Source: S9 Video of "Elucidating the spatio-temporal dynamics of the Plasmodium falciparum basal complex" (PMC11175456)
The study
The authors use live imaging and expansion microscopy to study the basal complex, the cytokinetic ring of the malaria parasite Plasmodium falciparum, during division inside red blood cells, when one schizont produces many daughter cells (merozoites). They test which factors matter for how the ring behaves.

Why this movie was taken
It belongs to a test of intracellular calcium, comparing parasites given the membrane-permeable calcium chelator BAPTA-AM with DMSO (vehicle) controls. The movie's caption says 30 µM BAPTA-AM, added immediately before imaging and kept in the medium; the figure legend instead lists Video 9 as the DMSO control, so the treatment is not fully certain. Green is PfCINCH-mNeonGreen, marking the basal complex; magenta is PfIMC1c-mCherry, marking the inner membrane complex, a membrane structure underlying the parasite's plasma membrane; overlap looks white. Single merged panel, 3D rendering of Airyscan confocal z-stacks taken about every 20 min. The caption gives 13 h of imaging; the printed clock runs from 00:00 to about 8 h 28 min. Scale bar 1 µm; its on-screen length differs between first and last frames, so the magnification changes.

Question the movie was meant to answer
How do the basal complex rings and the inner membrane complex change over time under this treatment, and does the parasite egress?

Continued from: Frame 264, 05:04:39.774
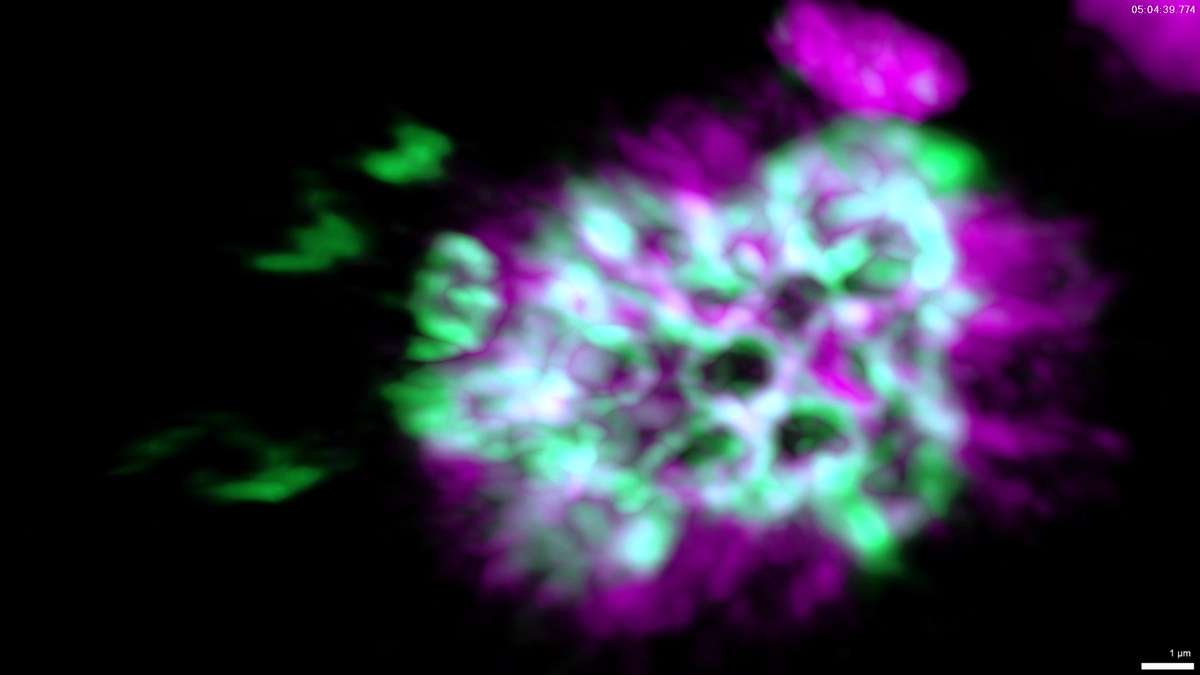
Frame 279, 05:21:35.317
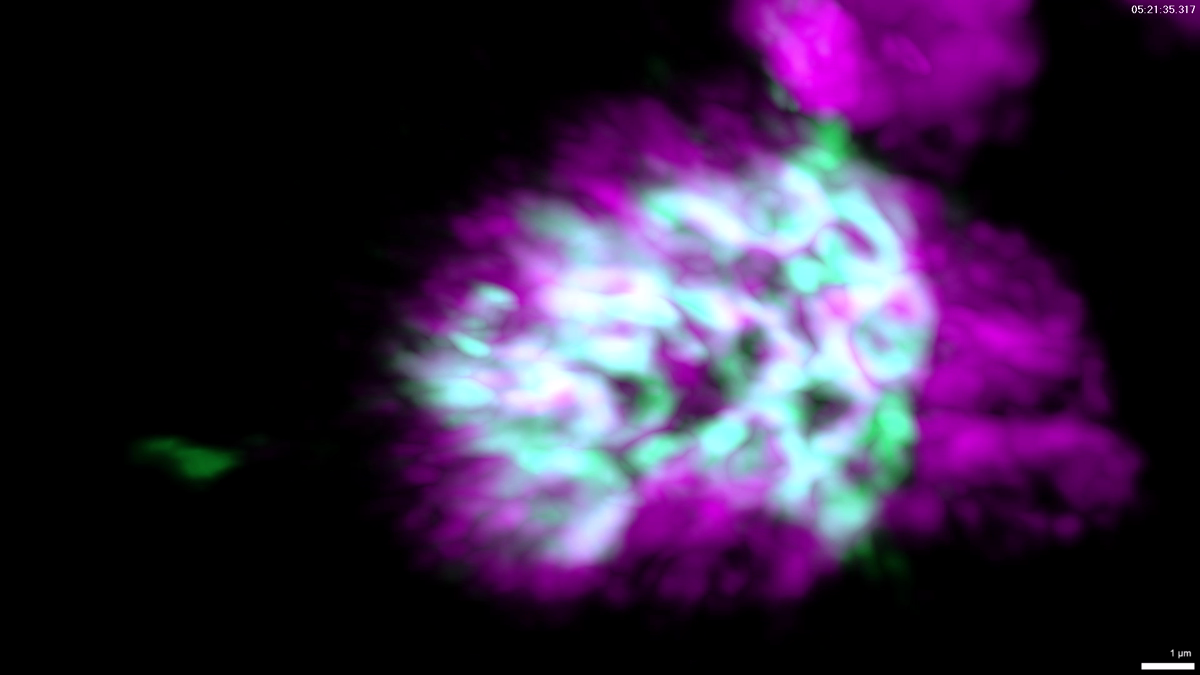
The central schizont's daughters are probably still elongating, with IMC scaffold lengthening and thickening outside their basal complexes. Since 305 min the PfIMC1c halo has become denser and more continuous, and on one flank it forms broad lobes that could be groups of daughter bodies lying side by side. A PfIMC1c-rich parasite pressed behind that flank could also contribute, because those lobes have a rather sharp boundary with the ring zone.

PfCINCH occupies a tighter central territory, about a sixth smaller in area, and the open rings seen at 305 min have given way to smaller openings and slit-like profiles, many with PfIMC1c overlap. With magnification steady, this is probably contraction getting under way. Turning rings on edge would look similar, though, and several openings persist, so closure is not shown.

Most of the outlying PfCINCH structures have gone while the schizont stays clustered, so their loss is not evidence of egress. If BAPTA is acting, scaffold growth has not stalled.

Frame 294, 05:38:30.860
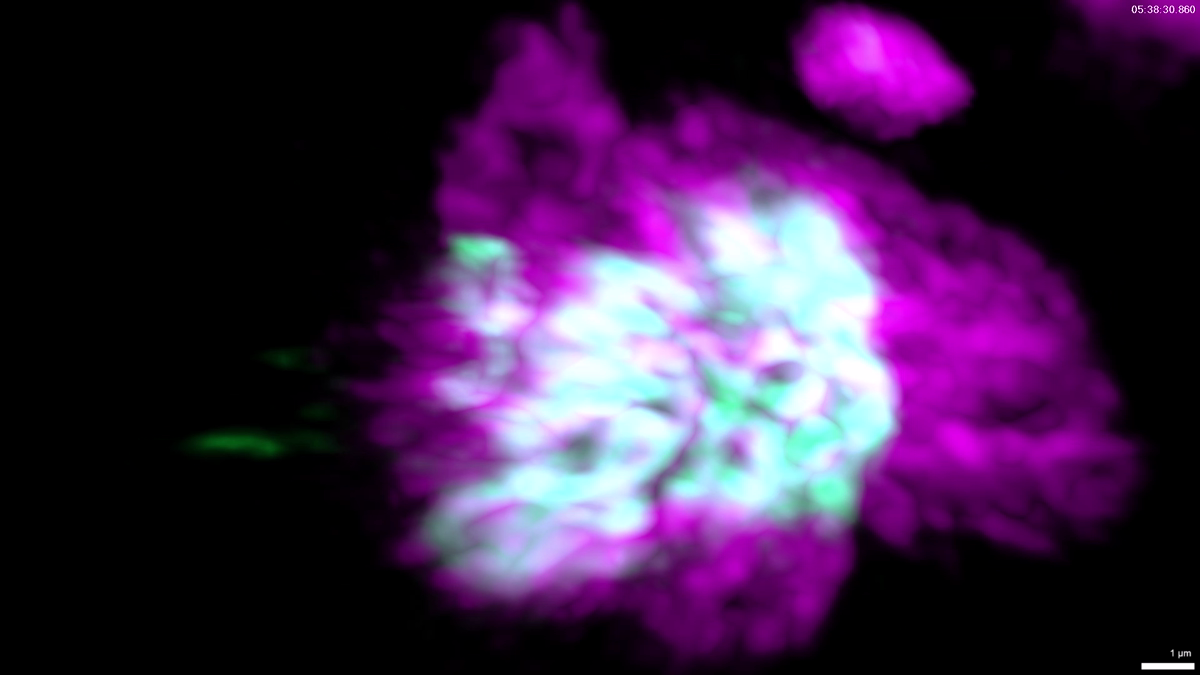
The central schizont's basal complexes are probably narrowing at the basal ends of its daughters, although crowding could mimic this. At a steady magnification, most of the larger PfCINCH ring openings at 322 min have given way to gaps of roughly 0.3 µm or less, judged by the opening magnification, within a dense mass. PfCINCH also brightens, with about twice as much of the mass now saturated, as expected when the same ring protein is packed into a smaller circumference; in other work PfCINCH signal rises as rings contract [PMC10317984]. Tilted rings overlapping in depth could also brighten and hide openings. The PfCINCH territory is only slightly smaller and now looks divided by a curved gap, perhaps between two clusters of daughters.

PfIMC1c extends farther outside the rings and joins the flank lobes along the upper side. Since those lobes keep their position as the upper neighbour separates, they more probably belong to this schizont, though an attached parasite is not excluded. A new hollow lobe on another side appears within one time step, so drift is as likely as growth. The rings stay clustered, without clear egress. If BAPTA is acting, it has not visibly stopped late segmentation.

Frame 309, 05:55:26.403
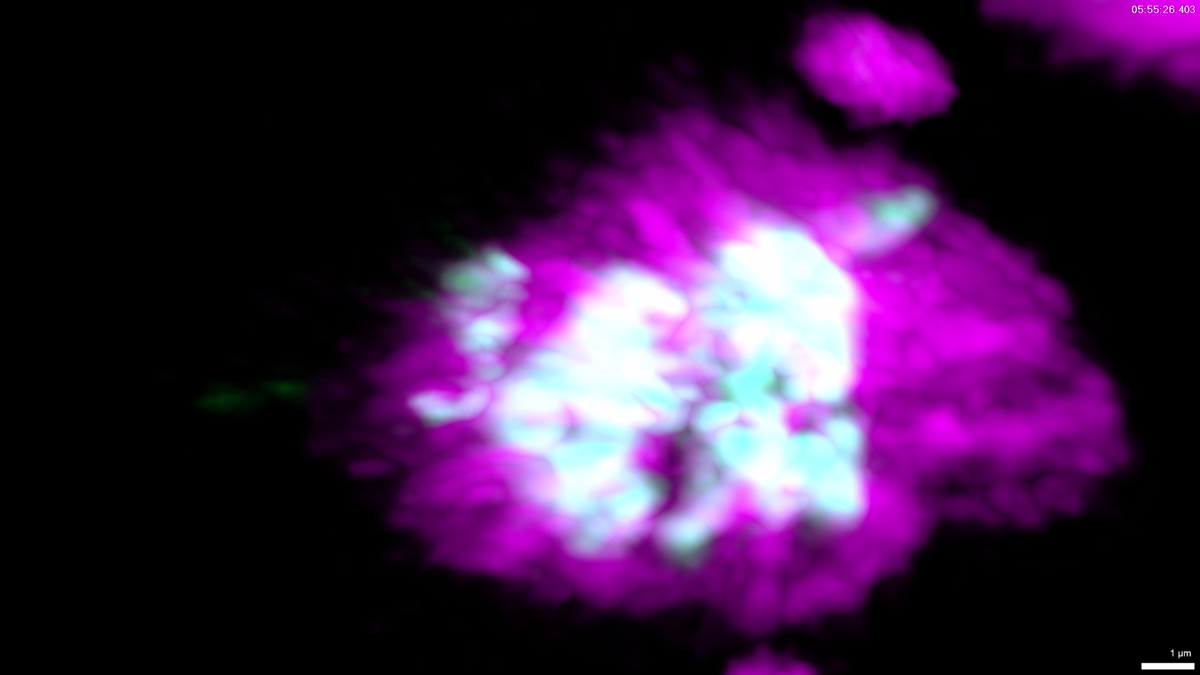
The basal complexes are now more convincingly contracting toward the daughters' basal ends. At a nearly steady magnification, the main PfCINCH territory loses about a fifth of its area, or roughly an eighth in each direction, and most remaining ring openings give way to compact, bright clumps around a few gaps. Along the lower edge, areas that held both markers now show PfIMC1c alone, as expected if rings narrow and draw inward while scaffold stays behind. Signal saturation or turning could still hide small openings, so full closure is not shown.

PfIMC1c forms a fuller fringe with streaks pointing outward, consistent with elongated daughters radiating from a shared basal centre. The hollow lobe has vanished, so it was probably drifting material rather than growth. A separate PfCINCH patch on the upper flank appears abruptly and may be another parasite's.

The displayed bar would make this whole mass about 14 µm wide, but that bar shrank earlier while the rings did not. On the opening magnification the mass spans about 8 µm, which fits one infected red cell, so a second schizont is not needed to explain its size. Egress is not evident. If BAPTA is acting, it has probably not blocked contraction.

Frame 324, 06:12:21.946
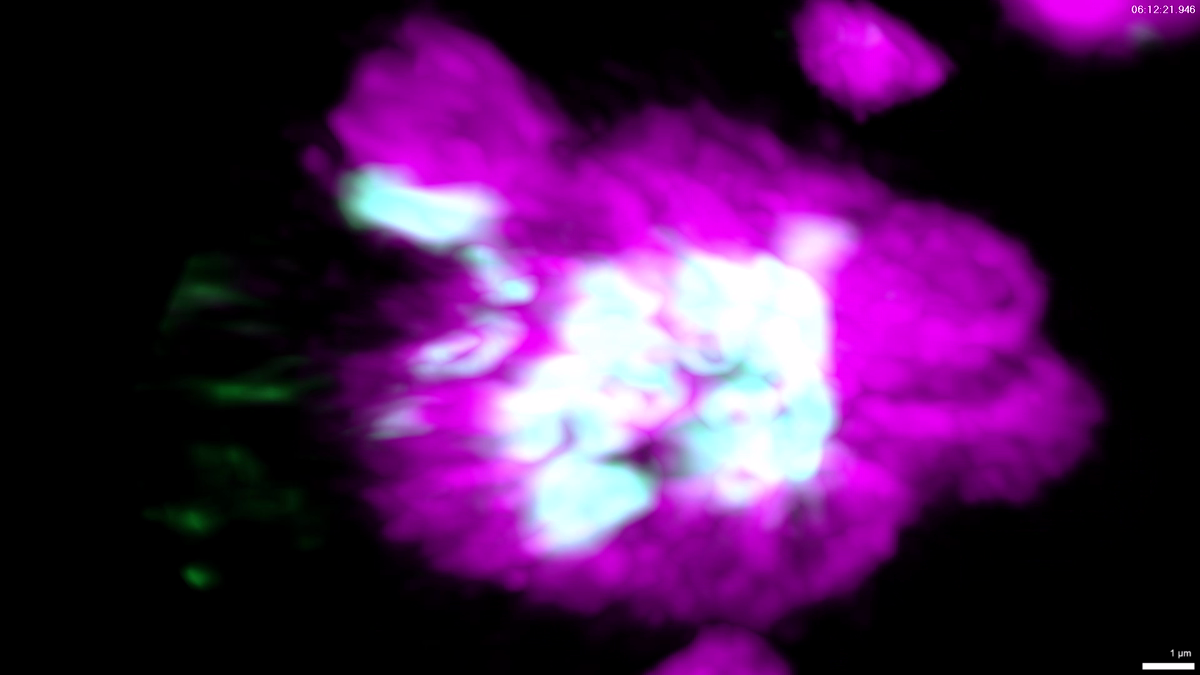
The schizont is probably still in late segmentation, with its basal complexes compacting more slowly than in the previous step. At an unchanged scale bar, the central PfCINCH territory is only slightly smaller and remains a dense mass with a few slits and gaps. That fits contraction continuing or nearing completion, but crowding and saturation still prevent measurement of individual rings. One slit-like profile beside the main mass keeps a PfIMC1c-lined opening, so not every ring has demonstrably closed.

A new PfIMC1c-rich lobe appears on the upper flank with a PfCINCH bar along its inner base. This is the polarity expected for side-by-side daughters, with scaffold toward their apical ends and basal complexes together at the base. Its appearance within one 17-minute step is too abrupt for growth alone; a cluster turning into view or another parasite drifting in is more likely.

The flank lobes and fringe stay attached, and no daughters disperse, so egress has not visibly occurred. If BAPTA is acting, late-stage organization persists past six hours.

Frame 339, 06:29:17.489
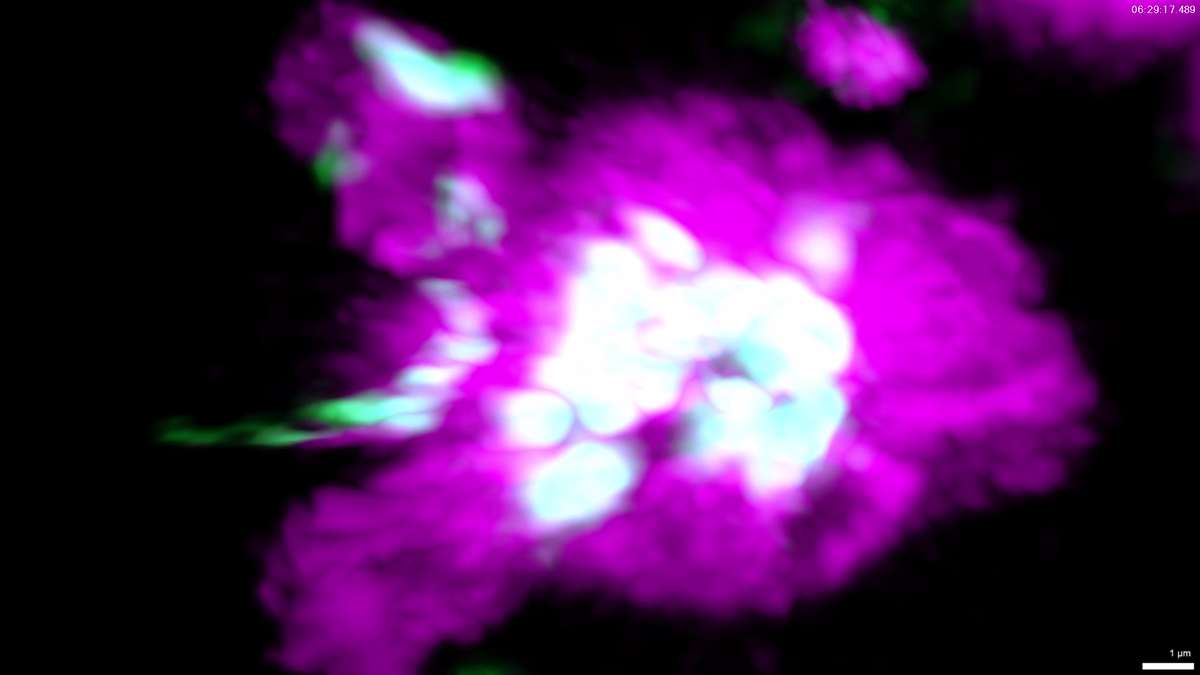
The schizont is still in late segmentation, and its basal complexes are probably contracted or nearly so, although closure cannot be shown. The central PfCINCH territory has stopped shrinking noticeably, while its slits give way to smoother, rounded clumps around a small remaining gap. These clumps are large enough to be several narrowed rings merged together, or single rings whose openings are filled by saturated signal.

On the flank, the slit-like ring I used as evidence of an open complex is no longer recognizable; a chain of short PfCINCH segments lies there instead. That could be closure or turning on edge. A thin, PfIMC1c-free PfCINCH streak beyond it is probably not intact daughters.

The upper lobe's bright PfCINCH band now lies near its outer end, so my earlier polarity reading there is weakened; this is more likely a separate, rotating parasite. Another PfIMC1c-rich lobe appears below, too abruptly for growth. The main PfIMC1c fringe remains gathered around the centre, so egress is not evident.

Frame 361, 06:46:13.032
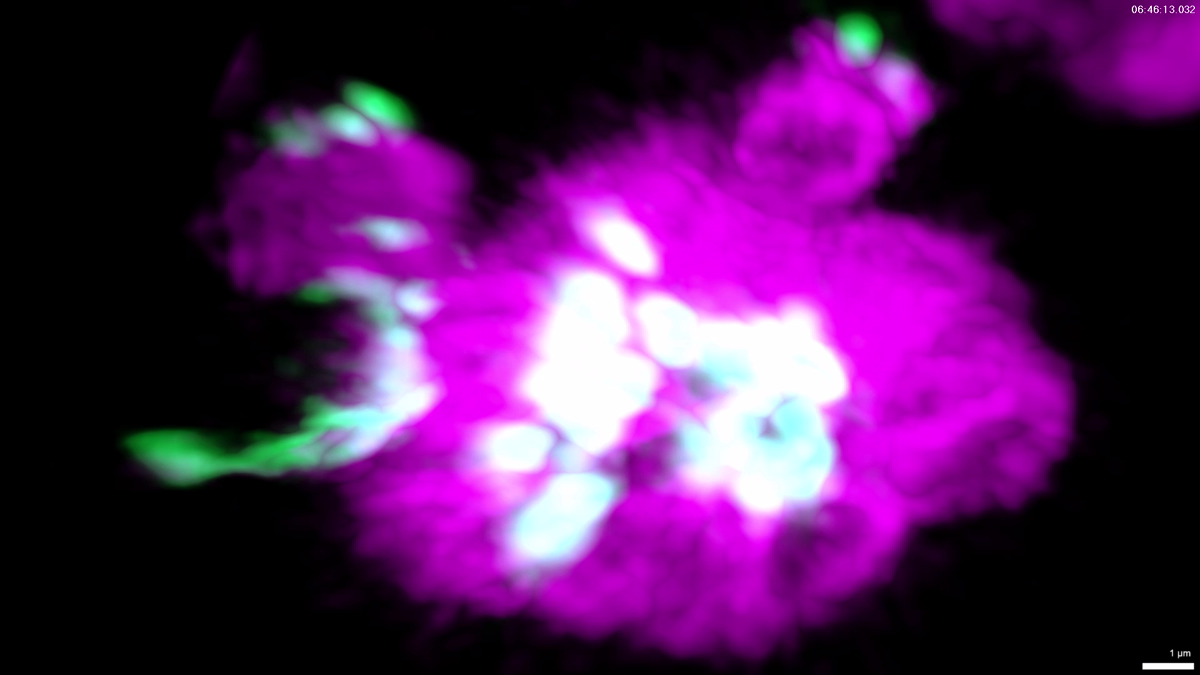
The schizont is still held together in late segmentation, and its contracted or contracting basal complexes now sort into more distinct groups. The PfCINCH mass that was nearly continuous at 389 min is split by PfIMC1c-rich gaps into an elongated cluster, a second larger cluster and several separate clumps. Daughters gathering around more than one basal centre would give this pattern, but so would a slight turn that exposes existing gaps. One ring-like profile in the second cluster has a small dark opening, so "contracted or nearly so" was probably too firm for every ring, unless this is several clumps around a gap.

The PfIMC1c fringe keeps its extent around both clusters, and no daughters disperse, so egress is not evident. The lower lobe that appeared last time has gone and another has arrived on the upper side, which fits drifting parasites. The flank chain now curves around an unlabelled space, perhaps edge-on basal complexes of a less advanced neighbour. If BAPTA is acting, the cluster remains intact near seven hours.

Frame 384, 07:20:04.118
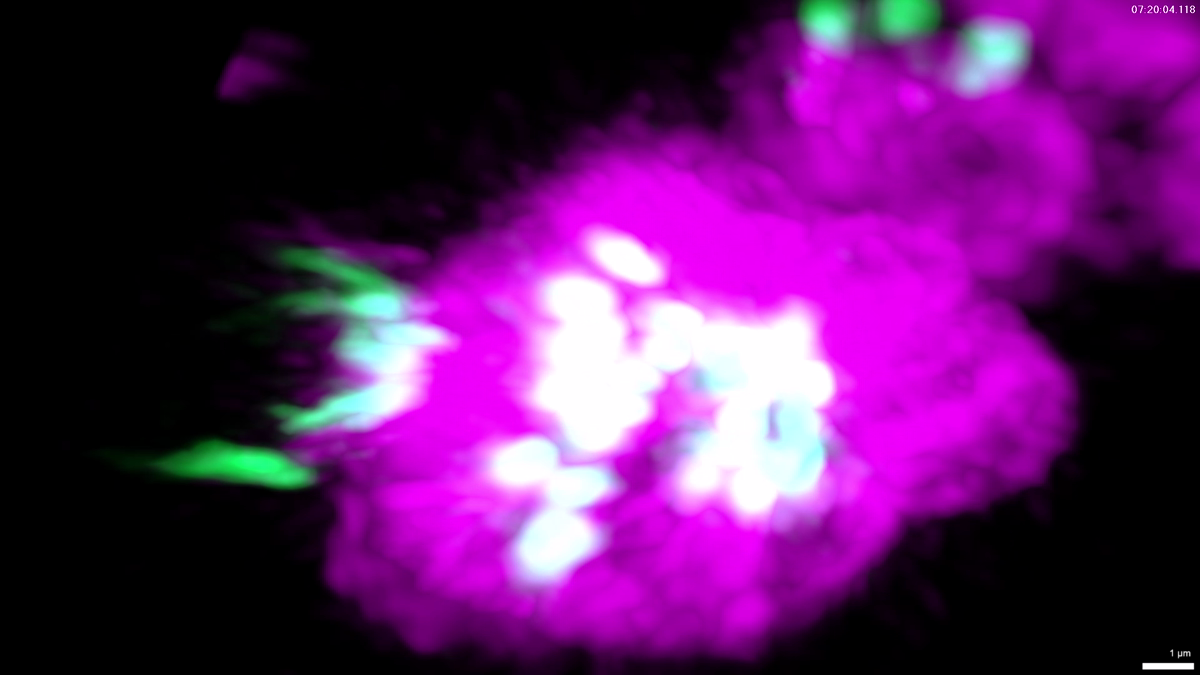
The schizont has probably settled into a late, fully packed state, with daughters still gathered and its basal complexes barely rearranging. The two main PfCINCH clusters keep nearly the same layout through 423 and 440 min, so the parasite has turned little and the PfIMC1c-rich gap between them is probably real. That favours daughters grouped around more than one basal centre. The only clear local change is at the lower edge, where PfCINCH clumps separate more distinctly, perhaps as neighbouring daughters draw apart. The small opening in the second cluster persists as a slit, so complete closure is still not shown.

PfIMC1c holds its extent with a more rounded, lobed lower margin, as closely packed daughters might give, and none disperse: egress has not occurred. This fits BAPTA blocking calcium-dependent egress, but a control schizont not yet ready would look the same.

The flank chain becomes tapered, splayed streaks, weakening my reading of it as a less advanced neighbour's edge-on basal complexes; material moving during the z-stack is likelier.

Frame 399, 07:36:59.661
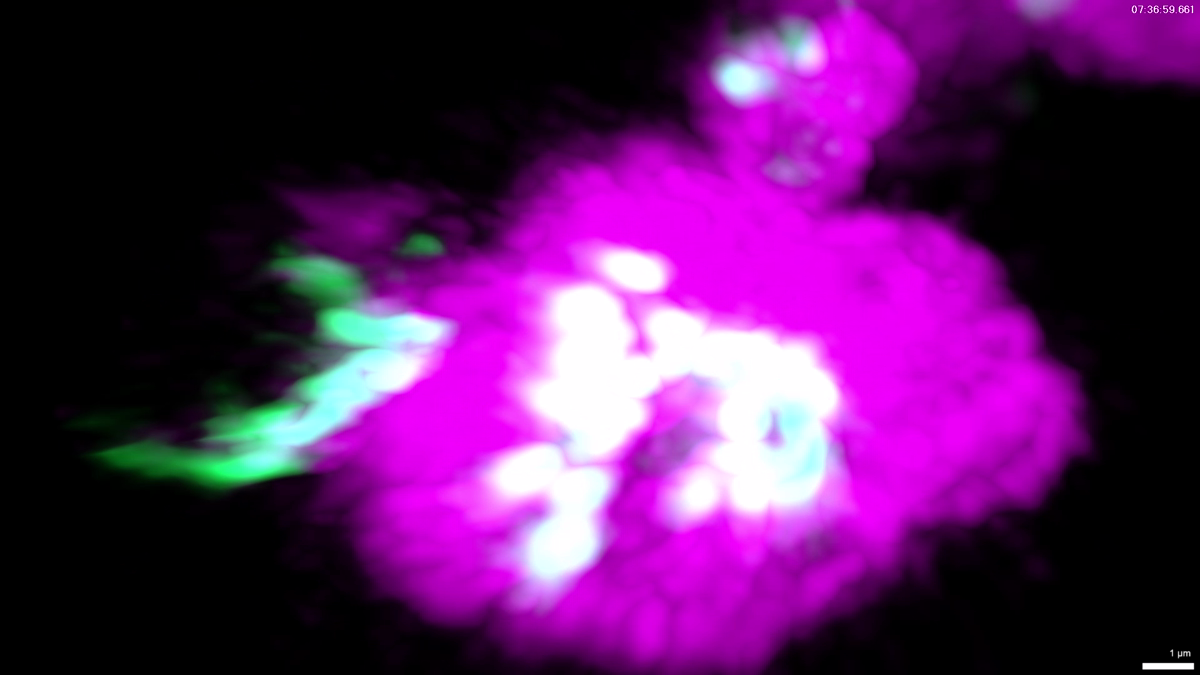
The schizont is holding its late, packed state, with daughters still gathered and no egress at 457 minutes. Its PfCINCH clusters keep the same layout, and the slit in the second cluster persists, so basal complex contraction has either finished or stalled short of demonstrable closure. The two clusters now read as one arch around a small PfIMC1c-poor space. That could be the residual body or leftover shared cytoplasm, with basal ends facing it, so my case for more than one basal centre is weaker. The lower clumps again touch, so their separation last time was probably not daughters drawing apart.

The upper neighbour has moved away, exposing a continuous, cobbled PfIMC1c margin, as tightly packed merozoites would give. A small PfIMC1c-rich body with PfCINCH spots now sits against that side; it could be another parasite, and nothing shows that this schizont released it.

The flank streaks now join into a bent band at the same place, which suggests an attached or trapped structure rather than freely drifting material. Intact daughters after nearly eight hours still fit either blocked egress or ordinary immaturity.

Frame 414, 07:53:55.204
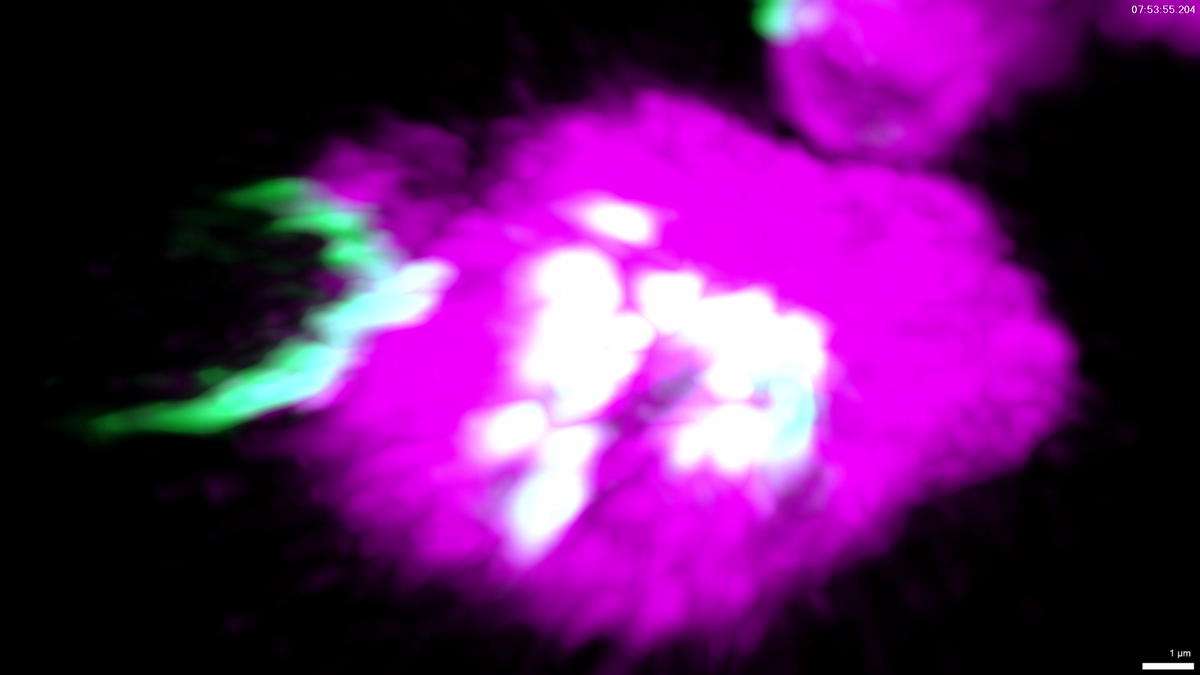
The schizont is still in its late, packed state at 474 minutes, with no egress and little change in its contracted basal complexes. The slit that persisted in the second PfCINCH cluster shrinks to a small notch between two clumps, facing the inner space under the arch, while the surrounding clumps keep their layout. A final ring narrowing could do this, but so could a slight tilt that brings two separate clumps together, so it does not prove that a last ring has closed. Fully contracted *P. falciparum* basal complexes average only about 0.13 µm across [PMC10317984], too small for an opening to show here. The PfIMC1c-poor space under the arch also looks narrower, as it would if basal ends were drawing together around a residual body.

PfIMC1c keeps its extent, with fine outward streaks along the lower margin that fit radially packed daughters. The flank PfCINCH band shifts together with the schizont, which strengthens the case for attachment; it again curves around an unlabelled space, perhaps a neighbouring cell pressed against it. The small PfIMC1c-rich body is replaced by a larger, rimmed profile, more likely a drifting parasite than released daughters. Blocked egress and ordinary immaturity remain indistinguishable.

